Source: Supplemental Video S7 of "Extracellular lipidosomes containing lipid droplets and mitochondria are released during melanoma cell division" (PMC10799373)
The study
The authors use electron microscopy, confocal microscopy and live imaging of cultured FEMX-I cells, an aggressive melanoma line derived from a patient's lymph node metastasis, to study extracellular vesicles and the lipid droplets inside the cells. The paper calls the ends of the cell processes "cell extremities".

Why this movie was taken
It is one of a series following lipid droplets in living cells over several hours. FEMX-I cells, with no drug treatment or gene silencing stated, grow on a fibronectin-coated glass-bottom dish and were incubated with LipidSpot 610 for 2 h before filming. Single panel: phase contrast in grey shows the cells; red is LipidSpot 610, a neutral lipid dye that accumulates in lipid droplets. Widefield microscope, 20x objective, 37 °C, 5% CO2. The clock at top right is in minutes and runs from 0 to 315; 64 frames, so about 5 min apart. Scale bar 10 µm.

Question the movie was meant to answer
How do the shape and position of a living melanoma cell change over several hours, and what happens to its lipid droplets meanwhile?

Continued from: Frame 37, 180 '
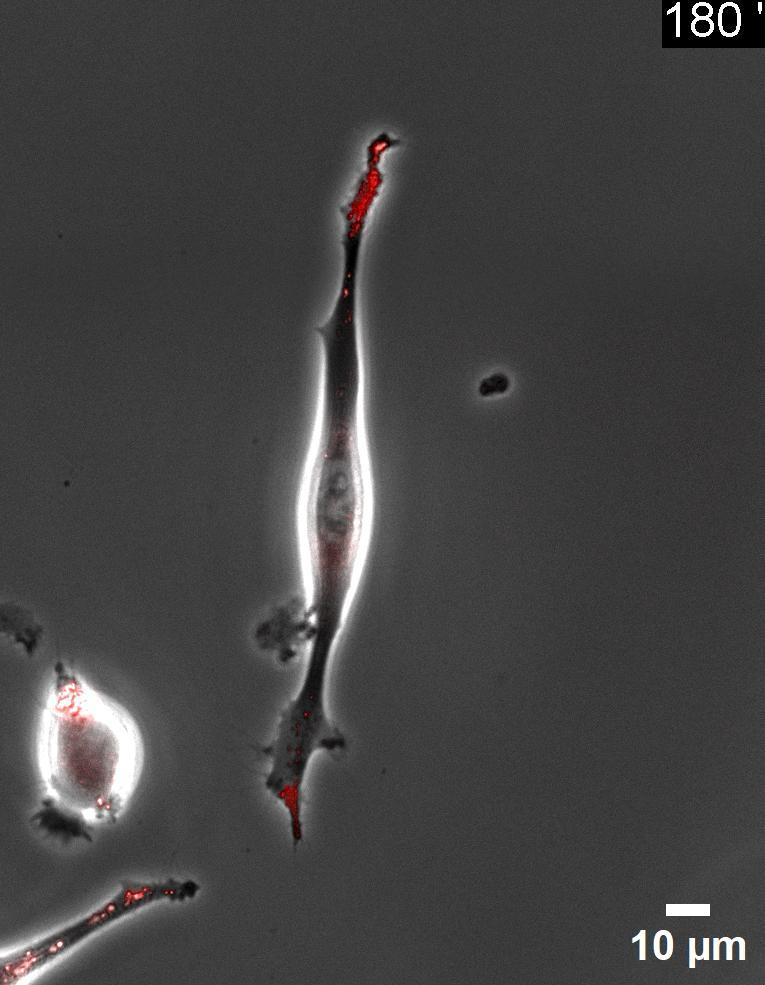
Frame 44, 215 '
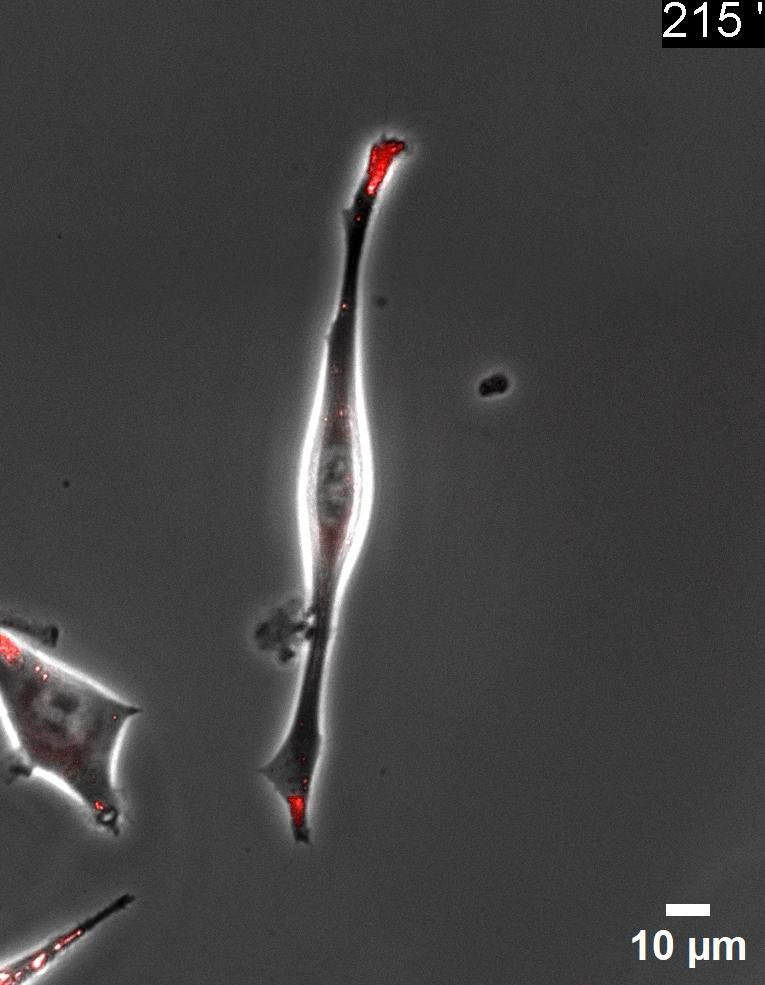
The main cell now holds its length, both ends anchored, while its interior shifts slowly toward the packed tip: the nucleus slides about 4 µm without either tip advancing. At the rear, the ruffling lamellae settle by 200 min into a smooth-edged triangle with concave sides, suggesting adhesions under tension. Droplets scattered there clear, leaving a short cluster at the extremity; some probably joined it. The packed cluster also compacts, its rear edge moving roughly 9 µm outward, so droplets can gather at an end without outgrowth.

The neighbour finally respreads. Its droplet-rich pole appears to meet the process of a fourth cell at about 190 min; the neighbour then elongates, grows another process by 205 min and flattens into a polygon showing one nucleus. The contact may have helped anchor it, though this is only a coincidence in time. Death is now unlikely and earlier mitotic rounding less likely. Most droplets stay at one pole; one reaches the new process only after it forms.

The third cell's tip retracts about 12 µm between 190 and 200 min, broadens briefly, then narrows, with its droplets falling further behind.

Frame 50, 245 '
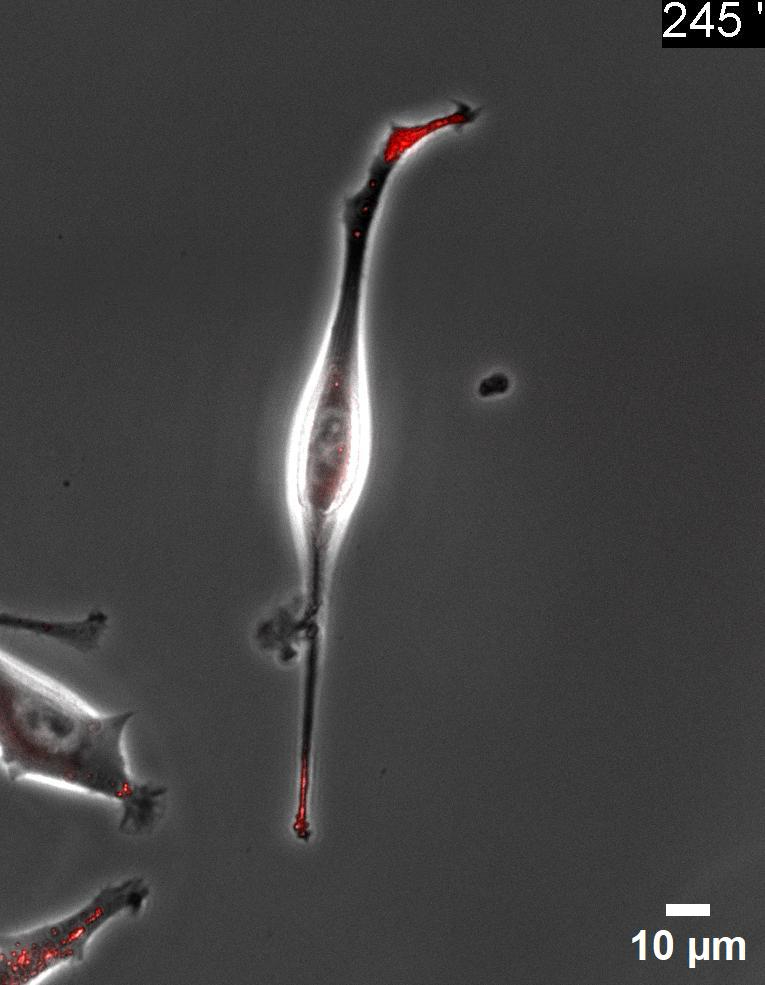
The main cell takes another step toward its droplet-packed tip, now by front extension as well as rear thinning. That tip gains about 17 µm, more than half of it after 235 min. A thin, dark process, probably actin-rich, leads, and by 245 min droplets fill it almost to its end while a few lag at the neck: protrusion first, cargo second, as before.

The nucleus slides about 8 µm the same way. At the rear, the triangular lamella collapses between 230 and 235 min, suggesting lost side adhesions, and the shaft then narrows to a thin tether, its cytoplasm probably drawn forward. The rear tip still holds. Its compact droplet cluster becomes a file about 18 µm long, mostly in the last 5 min; squeezing into a narrowing tube could explain this, though inward transport is possible.

The neighbour stays spread and fans out a ruffle ahead of one corner's droplets. The third cell's process widens by 225-230 min, and its droplets disperse into it.

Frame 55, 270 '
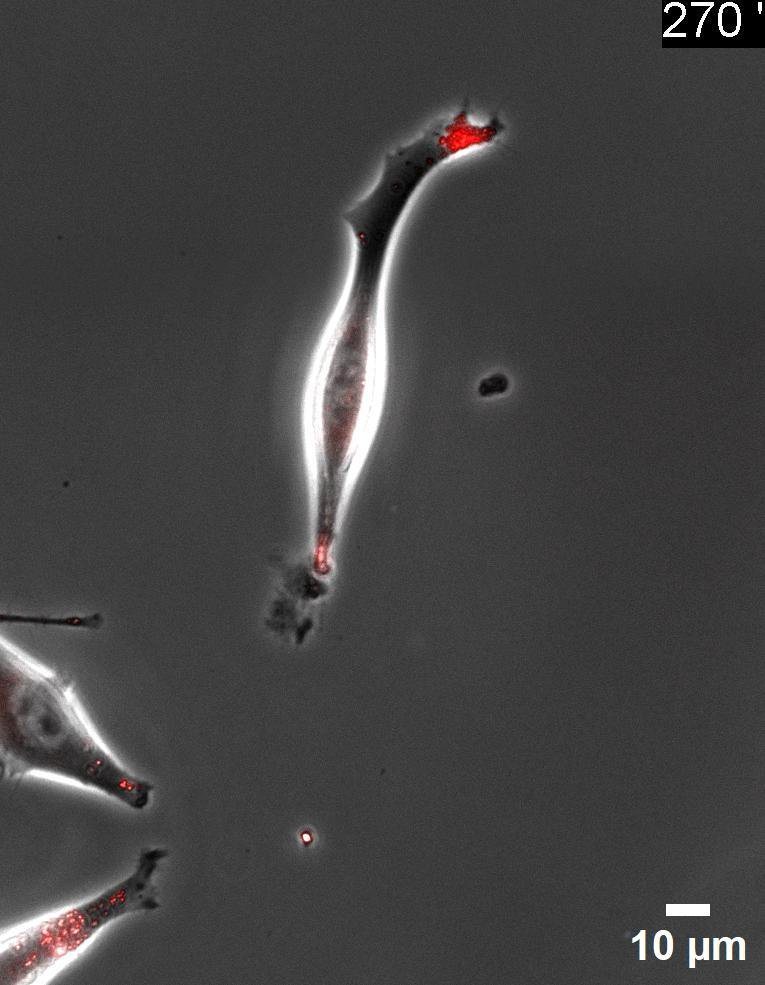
The main cell finally frees its rear, and the release is partly a tear: the extremity's end stays stuck to the dish as a LipidSpot-positive fragment about 3 µm across. By 255 min a thin thread still links it to the withdrawing process; by 260 min the thread is gone. The fragment stays put through 270 min, though its outline varies, as if a few joined droplets were turning. Adhesion there probably outlasted the tether's strength. Lipid cargo can thus be left outside the cell, though the dye alone cannot say whether as droplets or membrane.

The rest of the rear recoils about 50 µm between 250 and 260 min, suggesting stored tension, then slows at a granular clump that has lain on the dish beside the cell since the start. The cell probably grips this clump: it is dragged about 6 µm forward with the shaft between 245 and 255 min, starting before the tip tears. Most rear droplets travel inward, compacting at the new, blunter rear. The nucleus slides about 13 µm forward, mostly after release.

The front first loses its dark cap, then advances about 6 µm from 255 min. Its shaft spreads into a concave-edged lamella while the droplets compact outward, leaving stragglers.

The neighbour's fan collapses into a single pointed process.

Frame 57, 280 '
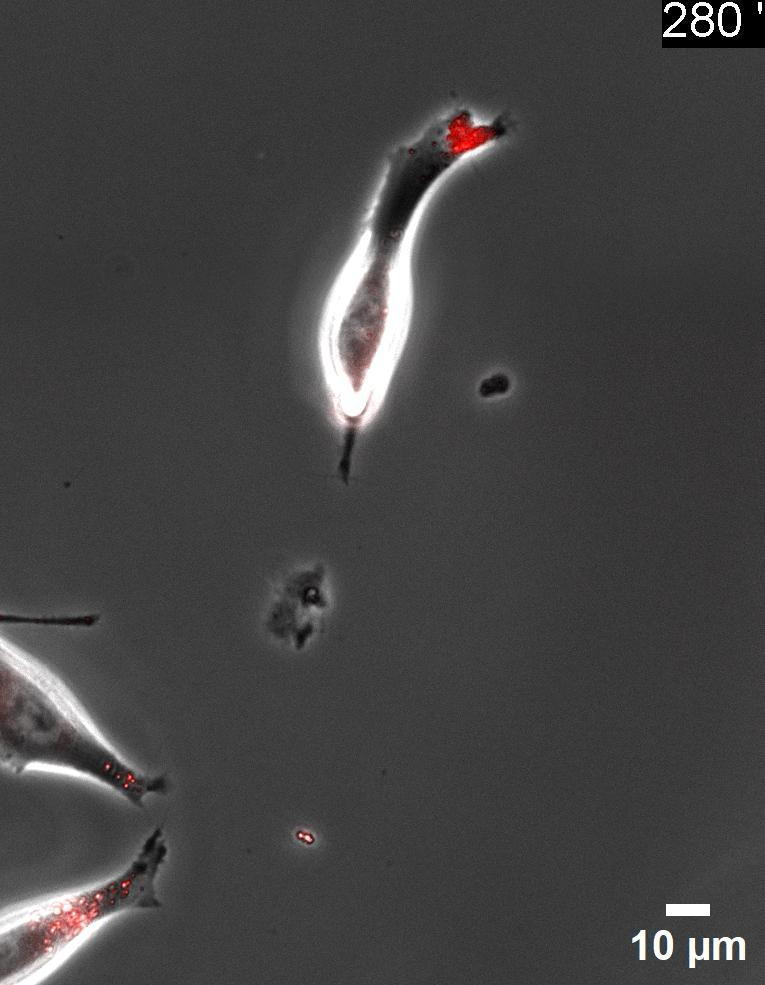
The main cell lets go of its second rear hold and rounds up. Between 275 and 280 min the rear of the cell body recoils about 33 µm, away from the granular clump its rear had been touching since 260 min. The clump was on the dish before the cell reached it, so this is release from outside material, not shedding of a lamella. The clump slips back about 1 µm at the same moment, as expected if the cell had been pulling on it. A thin, dark tail with a small foot still trails from the body, perhaps a retraction tether; its tip lies about 18 µm ahead of where the rear tip had been.

The nucleus had already slid about 7 µm forward before this release and slides a similar distance after it, so contractile pulling probably built tension first. The body becomes shorter and brighter at its rear, suggesting it is thicker.

The tail shows no LipidSpot. The rear droplet cluster gives way to a blurred signal around the rounded rear, so the droplets were probably carried in and lifted out of focus rather than shed.

The front holds, its droplets packed, as its side corner is drawn in. The neighbour and third cell again extend dark tips ahead of their droplets.

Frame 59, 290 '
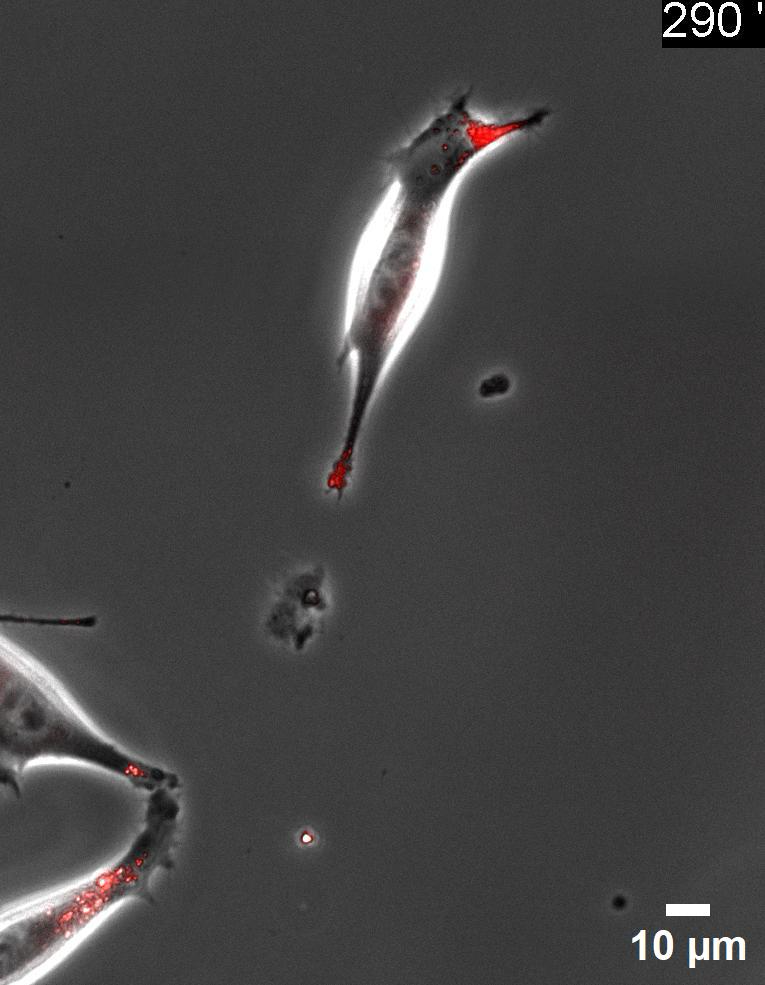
The main cell rebuilds a rear extremity after its recoil and quickly restocks it with lipid droplets. By 285 min the rounded rear has flattened into a taper, and droplets form a file and terminal cluster in the tail that looked empty at 280 min. By 290 min nearly all sit at its end, roughly 16 µm beyond the former blunt rear. This supports their having been carried in rather than shed. The thin tail was not just a passive tether: its tip has stayed within about 3 µm of its 280 min position and is now the rear process. Motors or returning cytoplasm could have driven the refilling.

The nucleus meanwhile slides about 14 µm forward, so droplets and nucleus move in opposite directions and the droplets are not simply towed with the cell body. The front tip advances about 8 µm, mostly by 285 min, drawing its droplets into a wedge, while stragglers lie in the spread, newly spiked region behind.

The neighbour and third cell's dark tips meet by 290 min, their droplets held back from the contact.

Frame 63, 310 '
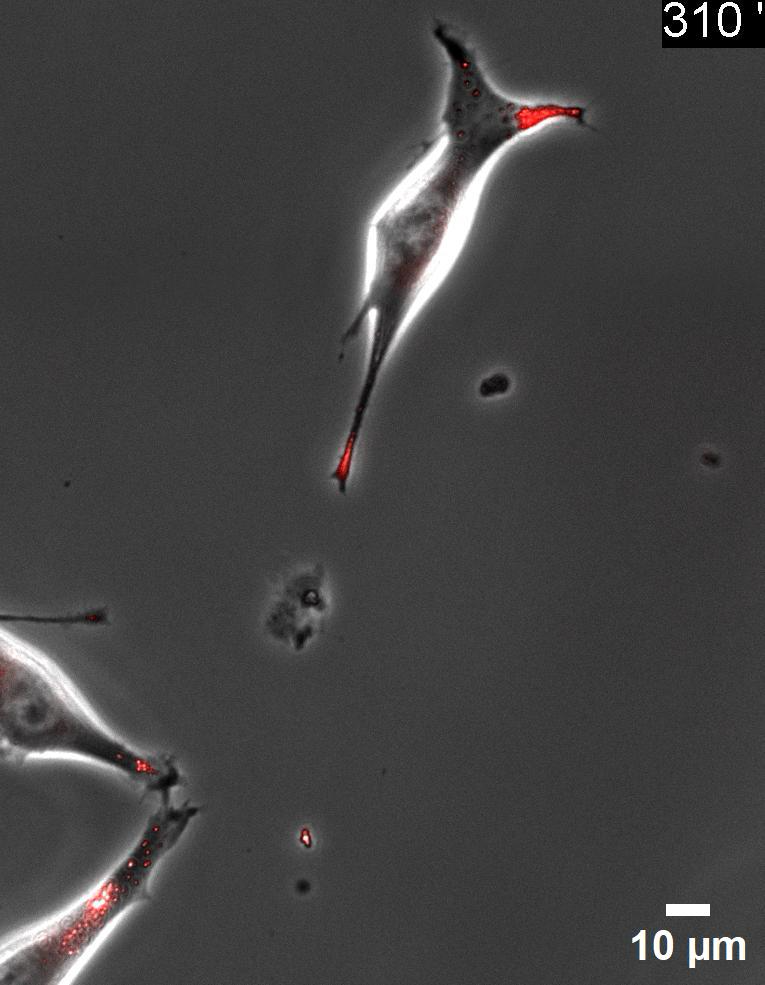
The main cell now splits its front into two competing processes, and again protrusion precedes the lipid droplets. The spiky corner beside the droplet-packed process grows roughly 16 µm, mostly by 305 min, as a thin, dark, probably actin-rich branch. It is nearly empty until 310 min, when a few droplets line up in its inner half. They probably come from the stragglers, as the main cluster stays in the older branch. That branch gains about 8 µm with a dark tip ahead by 305 min; its tip then stalls and droplets fill it almost to the end.

The nucleus slides steadily forward, about 10 µm, while the rear tip holds, so the cell lengthens and its rear process thins. The rear droplet clump is drawn into a narrow wedge but stays at the extremity. A side spike stretches between its fixed tip and the departing body, probably a retraction fibre. The torn-off lipid-positive fragment stays where it was left.

The neighbour and third cell now keep only a thin link, while droplets spread toward the tip of one of them.

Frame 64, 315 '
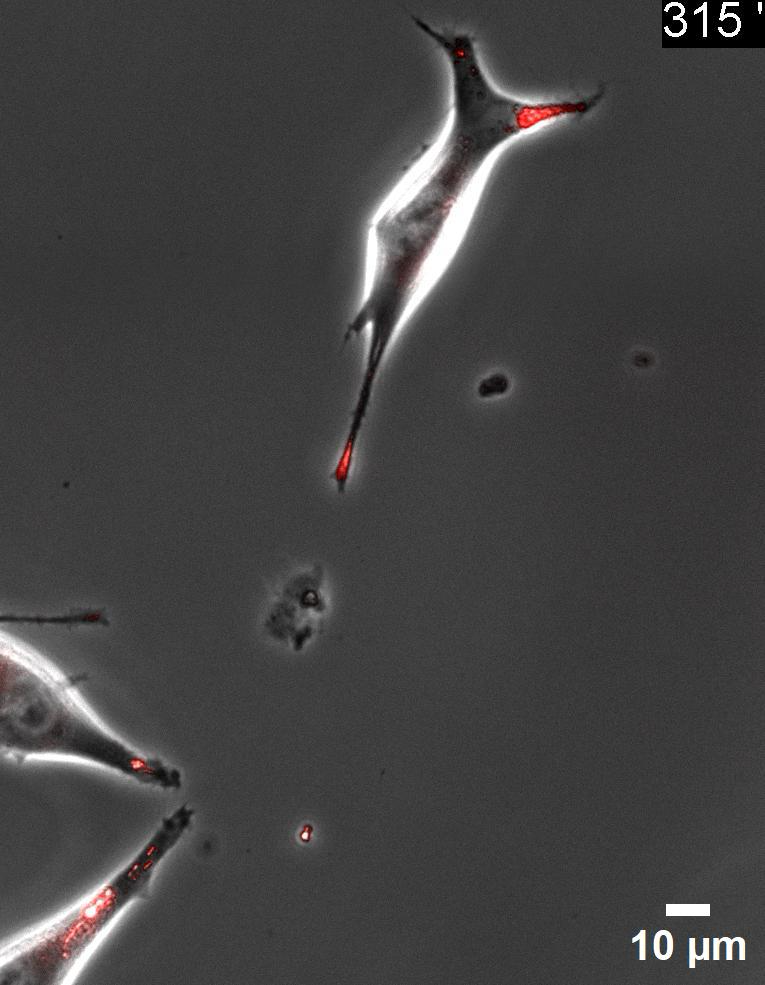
The main cell keeps both front branches but changes how each probes the dish, while lipid droplets close up on the two ends. The newer branch withdraws its broad dark tip by roughly 4 µm into a blunt end, leaving a thin spike that reaches about 6 µm beyond the old tip. Droplets now sit at that blunt end, so they can reach an extremity as its tip retracts. The older branch sends out a thin, hooked, probably actin-rich extension without droplets. Stragglers thin out in the narrowing region between branches; some probably joined the clusters.

The nucleus and droplet-packed rear tip hardly move. The side spike shortens and thickens, suggesting its contact let go. The neighbour and third cell separate, and one draws its droplets inward about 5 µm. The lipid-positive fragment remains where the rear tore off.

Over 315 min, droplets moved between sites yet repeatedly regathered at extremities, even as the cell reversed, tore free and rebuilt its rear. The movie cannot identify their transport mechanism.

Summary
This FEMX-I cell moves by opposed pulling between adherent extremities, probably through actin protrusion and actomyosin contraction. It repeatedly regathers neutral-lipid droplets at those ends. At 0 min it spans about 150 µm, with LipidSpot-labelled droplets packed at one tip and scattered through the opposite fan. Its nucleus wavers, then slides fan-ward by 90 min as the cell elongates. From 105–130 min it reverses and advances in steps toward the packed tip. The rear tears free at 250–260 min, leaving a lipid-positive fragment about 3 µm across. The recoiling rear then hangs at a granular clump that was on the dish from the start. The cell drags this clump about 6 µm and lets go at 275–280 min, recoiling again. It regains a droplet-filled rear extremity by 290 min, and the front forks by 310 min.

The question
Partly answered. The cell changes from a spindle (0 min) to a longer one (90 min) to a shorter forked cell (315 min). Its nucleus first goes backward about 18 µm, then ends roughly 80 µm from its start toward the originally packed tip. Droplets stay mostly at the extremities, alternately spreading into files (90, 245 min) and compacting (170, 270 min), and following new protrusions (180, 245, 310 min). They are redistributed as the cell moves; one small portion of lipid-positive material is left behind (255–315 min). Five-minute widefield frames of one main cell cannot track single droplets, measure synthesis or consumption, or separate motor transport from cytoplasmic flow.

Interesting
1. The torn rear leaves a LipidSpot-positive fragment that stays in place to 315 min. Migration might deposit lipid outside the cell. Another movie of the study (Video S6) shows a FEMX-I cell leaving a larger droplet-filled extremity behind as its body recoils at 65–70 min, and in Video S8 a cell takes in a lipid-positive particle at about 690 min, so such material could pass between cells. The tearing is clear; droplet content is not, since membrane also takes up some dye. Migrasomes, vesicles of about 2 µm that form on retraction fibres in other migrating cells (PMC11473597), are an alternative, although this fragment is the old tip itself. Perilipin-2 and membrane labels, followed by correlative electron microscopy, would test this.

2. Droplets usually enter protrusions after a dark, droplet-poor tip forms (90, 180, 245, 310 min). Dense actin may exclude them until microtubules or cytoplasm enter. I am fairly sure of the order, unsure of the cause; at 315 min droplets also reach a tip as it retracts. Imaging actin, microtubules and droplets every few seconds, with motor inhibition, could separate these explanations.

3. Between 280 and 290 min droplets refill the rear while the nucleus moves about 14 µm forward. This suggests active sorting to extremities, or tethering there, rather than passive towing; cytoplasm flowing back into the tail could also do it. The opposite movement is fairly clear, though focus changes may exaggerate the refilling. In other cultured cells nocodazole blocks and reverses droplet dispersion to the periphery (PMC4446796). Three-dimensional single-droplet tracking with photoactivated droplets, with and without nocodazole, would test it here.

